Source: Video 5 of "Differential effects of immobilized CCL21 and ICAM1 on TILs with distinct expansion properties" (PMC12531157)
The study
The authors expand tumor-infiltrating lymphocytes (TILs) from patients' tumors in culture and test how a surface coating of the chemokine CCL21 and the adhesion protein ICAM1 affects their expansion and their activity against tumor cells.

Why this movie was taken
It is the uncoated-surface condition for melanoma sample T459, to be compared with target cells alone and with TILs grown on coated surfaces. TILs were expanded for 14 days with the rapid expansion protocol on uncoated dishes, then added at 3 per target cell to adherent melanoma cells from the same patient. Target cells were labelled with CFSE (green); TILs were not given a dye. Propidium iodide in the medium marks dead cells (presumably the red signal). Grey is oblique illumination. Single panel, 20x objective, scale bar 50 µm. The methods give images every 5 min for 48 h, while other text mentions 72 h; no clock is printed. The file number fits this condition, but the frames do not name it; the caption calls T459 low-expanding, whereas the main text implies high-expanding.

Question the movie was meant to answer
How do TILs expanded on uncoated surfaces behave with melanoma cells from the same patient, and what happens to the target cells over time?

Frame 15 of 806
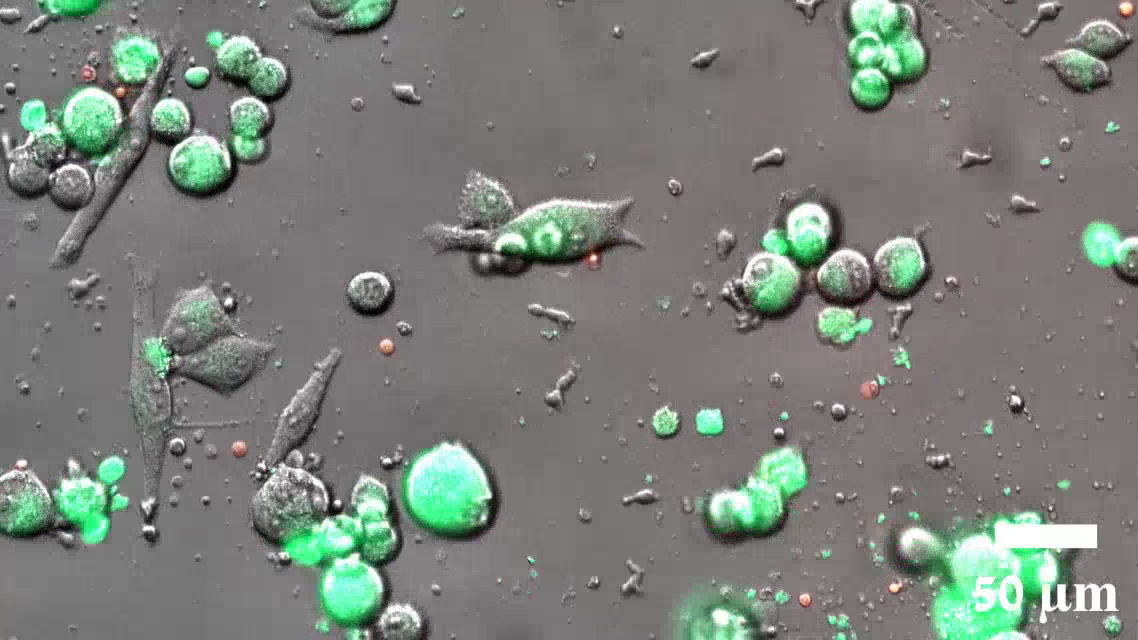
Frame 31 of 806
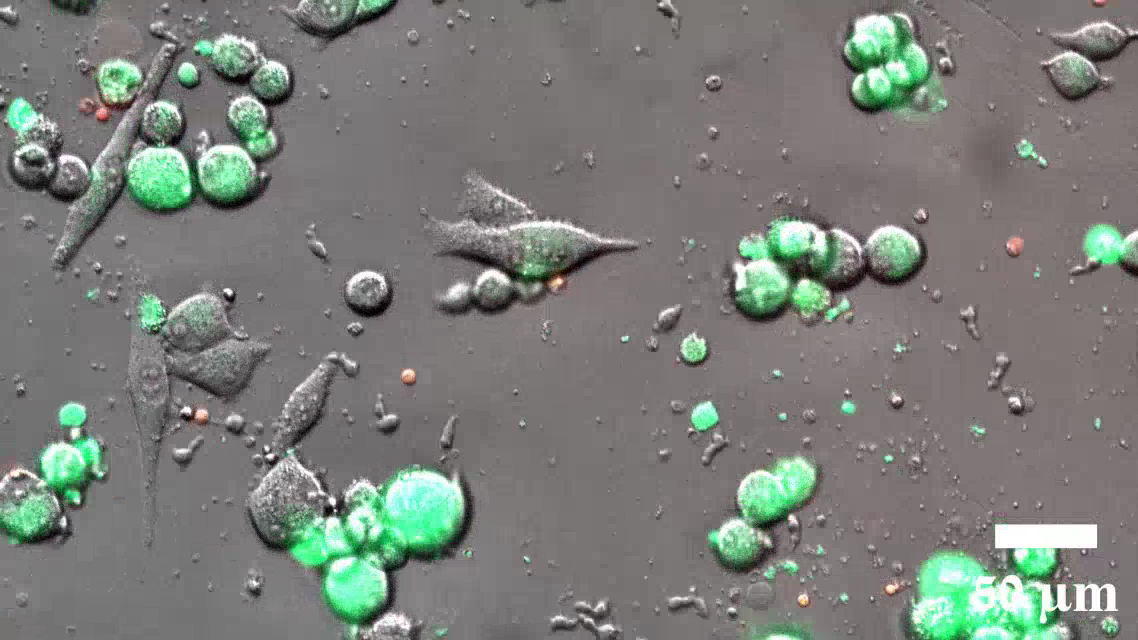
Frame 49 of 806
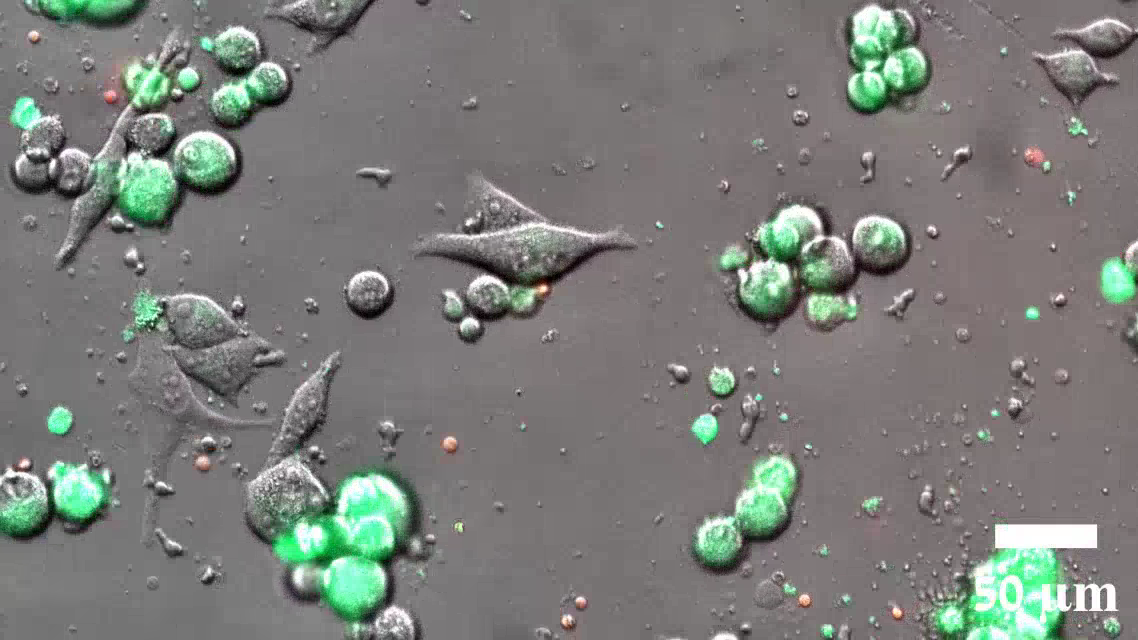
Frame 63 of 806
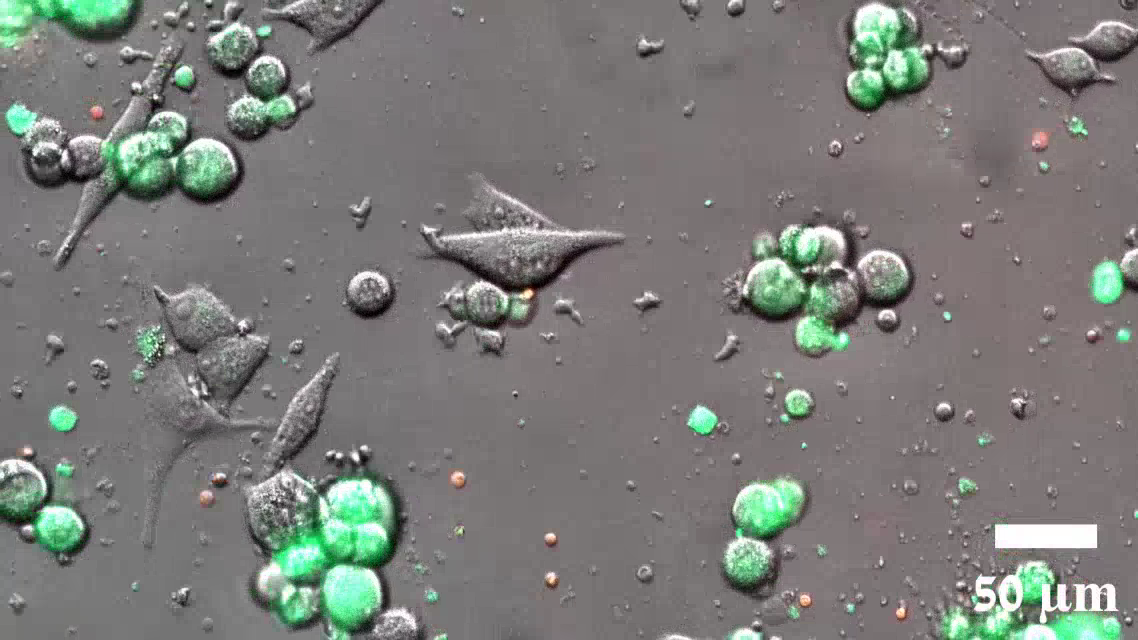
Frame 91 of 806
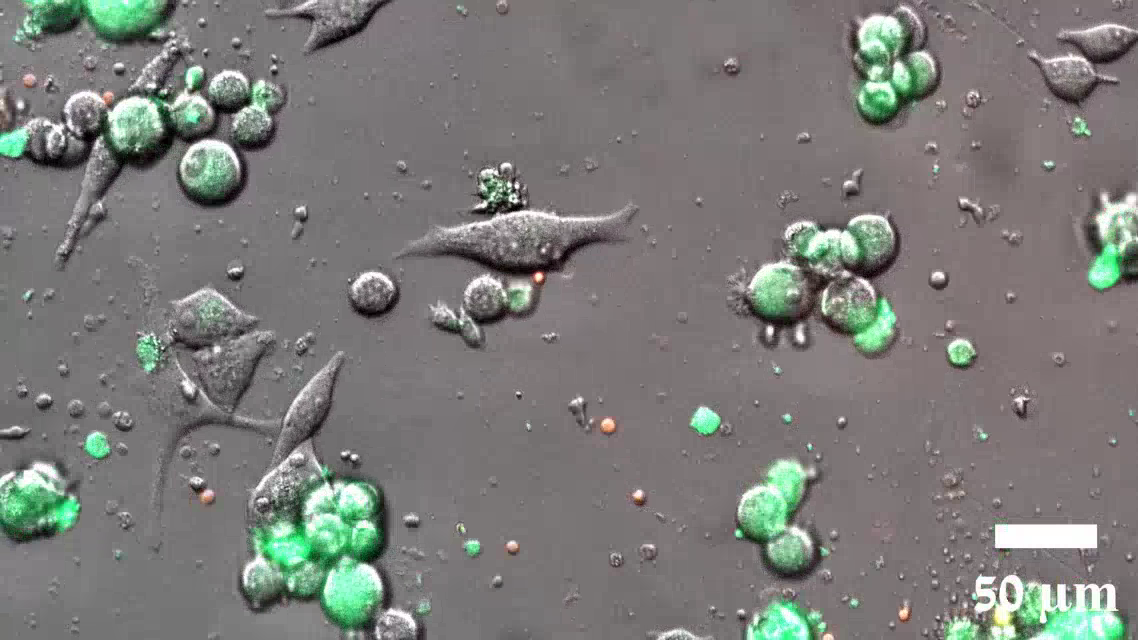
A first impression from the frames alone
A giant CFSE-bright sphere seems to resolve into several smaller round cells, then blebs. Seen: a single smooth sphere about 33 µm wide at frames 1-31 joins the cluster. At its place inner round outlines appear by 46-49, and about four lobes of similar CFSE brightness by 63-92. Part of this mass is blebbed by 115. The notes describe docking and blebbing but not the lobes. Inference: this could be multipolar division of a polyploid giant cell, opening of a cell-in-cell structure, or coarse pre-death lobulation. Small cluster cells rolling over or under the sphere are a strong rival. Published work describes both polyploid giant tumour cells and cell-in-cell melanoma structures that resist T cells, so the distinction matters.

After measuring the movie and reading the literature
Giant green cell probably overlapped, not split
In one event, a giant green tumour cell that seems to break into about four smaller cells most likely stayed whole: at least one "lobe" was a separate neighbour that moved across it and looked bright because of the giant cell's light.

What could not be tested comes first. The movie has no depth, no nuclear or membrane label, and clipped green, so neither dye conservation nor above-versus-inside can be decided. This is one event.

A giant, smooth, CFSE-bright melanoma cell drifts into a cluster of smaller cells, and its place then looks like about four bright lobes. The first reader proposed multipolar division, opening of a cell-in-cell structure, or lobulation before death, and named overlap as a strong rival. The look is real; the overlap rival fits best.

Before contact the cluster already holds small round cells. One is outside the sphere at frames 25-39 and slides across its margin at 41-45, becoming the right lobe. The left and upper lobes appear to come from cluster cells too, but with gaps, and the thin upper-left lobe is untraced: 1 of about 4 traced, 2 probable. The right lobe's green is 91-104 beside the sphere and 117-162 over it. Meanwhile an outer circle of about 38-43 µm, glow included, still fits around the lobes to frame 103. A divided cell should not leave its own outline behind its daughters.

Later, a small cell stands clear on the right from about 137, and two by 153-169, where the lower lobes were. Its green is 42, then 18, beside a giant body at 110-120. Daughters should keep roughly the parent's dye concentration. The simplest account, an inference, is that the sphere's glow lit neighbours lying above or below it. Movie 4, without TILs, shows one pair with the same circle-in-circle look.

Several measurements go against a tidy story. The sphere region's green dips from 136 to 46-60 at 107-127 before the giant body reads 110-120. Contour fits at 107-151 are weak, and some fail. The exit value lies below the pre-contact value, while whole-frame green falls about 64% from frame 1 to 157. The two lower lobes cross at 129-137, so which one emerges is unclear. The identity of the sphere with the giant body at 143-165 is therefore inferred. Blebbing at 95-131 is genuine and at the upper right, probably a small cell dying, but the sphere's margin cannot be excluded.

The paper's passages and supplement text do not mention the event; the Supplementary Fig. 5 image could not be opened. Transient cell-in-cell melanoma under T cells (PMC9489212) is the nearest published result. I score this as an overlap artefact, low interest.

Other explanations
Multipolar division of a polyploid giant, about 2%: for, about four lobes; against, outer contour persists, 1 of 4 lobes pre-exists, a dim cell emerges although daughters should keep dye concentration. Opening of a pre-existing cell-in-cell structure, about 2%: against, the sphere is smooth before contact and the right lobe comes from outside. Temporary internalisation of neighbours, about 5%: for, small cells lie inside the projected outline for tens of frames; against, the overlap look also occurs without TILs and no vacuole is seen; z-data are missing. Pre-death lobulation or death of the sphere itself, about 4%: for, blebbing at 95-131 and the green dip at 107-127; against, blebbing is at the upper right and a giant green body is present afterwards; if that body is a different cell this rival gains.

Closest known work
Nearest opened: PMC9489212 (passages): T cells, including autologous TILs with human melanoma, induce transient cell-in-cell structures. Same setting; there enclosure is shown by confocal and EM, here there is no depth and overlap suffices. PMC9957731 (passages): polyploid giant ovarian cancer cells, labelled nuclei and membranes, multipolar events and entosis; here no nuclei labelled and no division shown. PMC8334289 (abstract only): neosis after irradiation. Nothing is left as new.

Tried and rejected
Dye conservation: not usable, clipped and contaminated by neighbours. Circle fit after 103 and in Movie 4: unreliable, jumps between cells; Movie 4's giant sphere lasting undivided to 801 is by eye. Frozen frames: none among decoded frames 1-139. Movie 6's giant grey-green cell: no splitting seen in sampled frames. Continuous trace of every lobe: achieved for 1 of about 4.

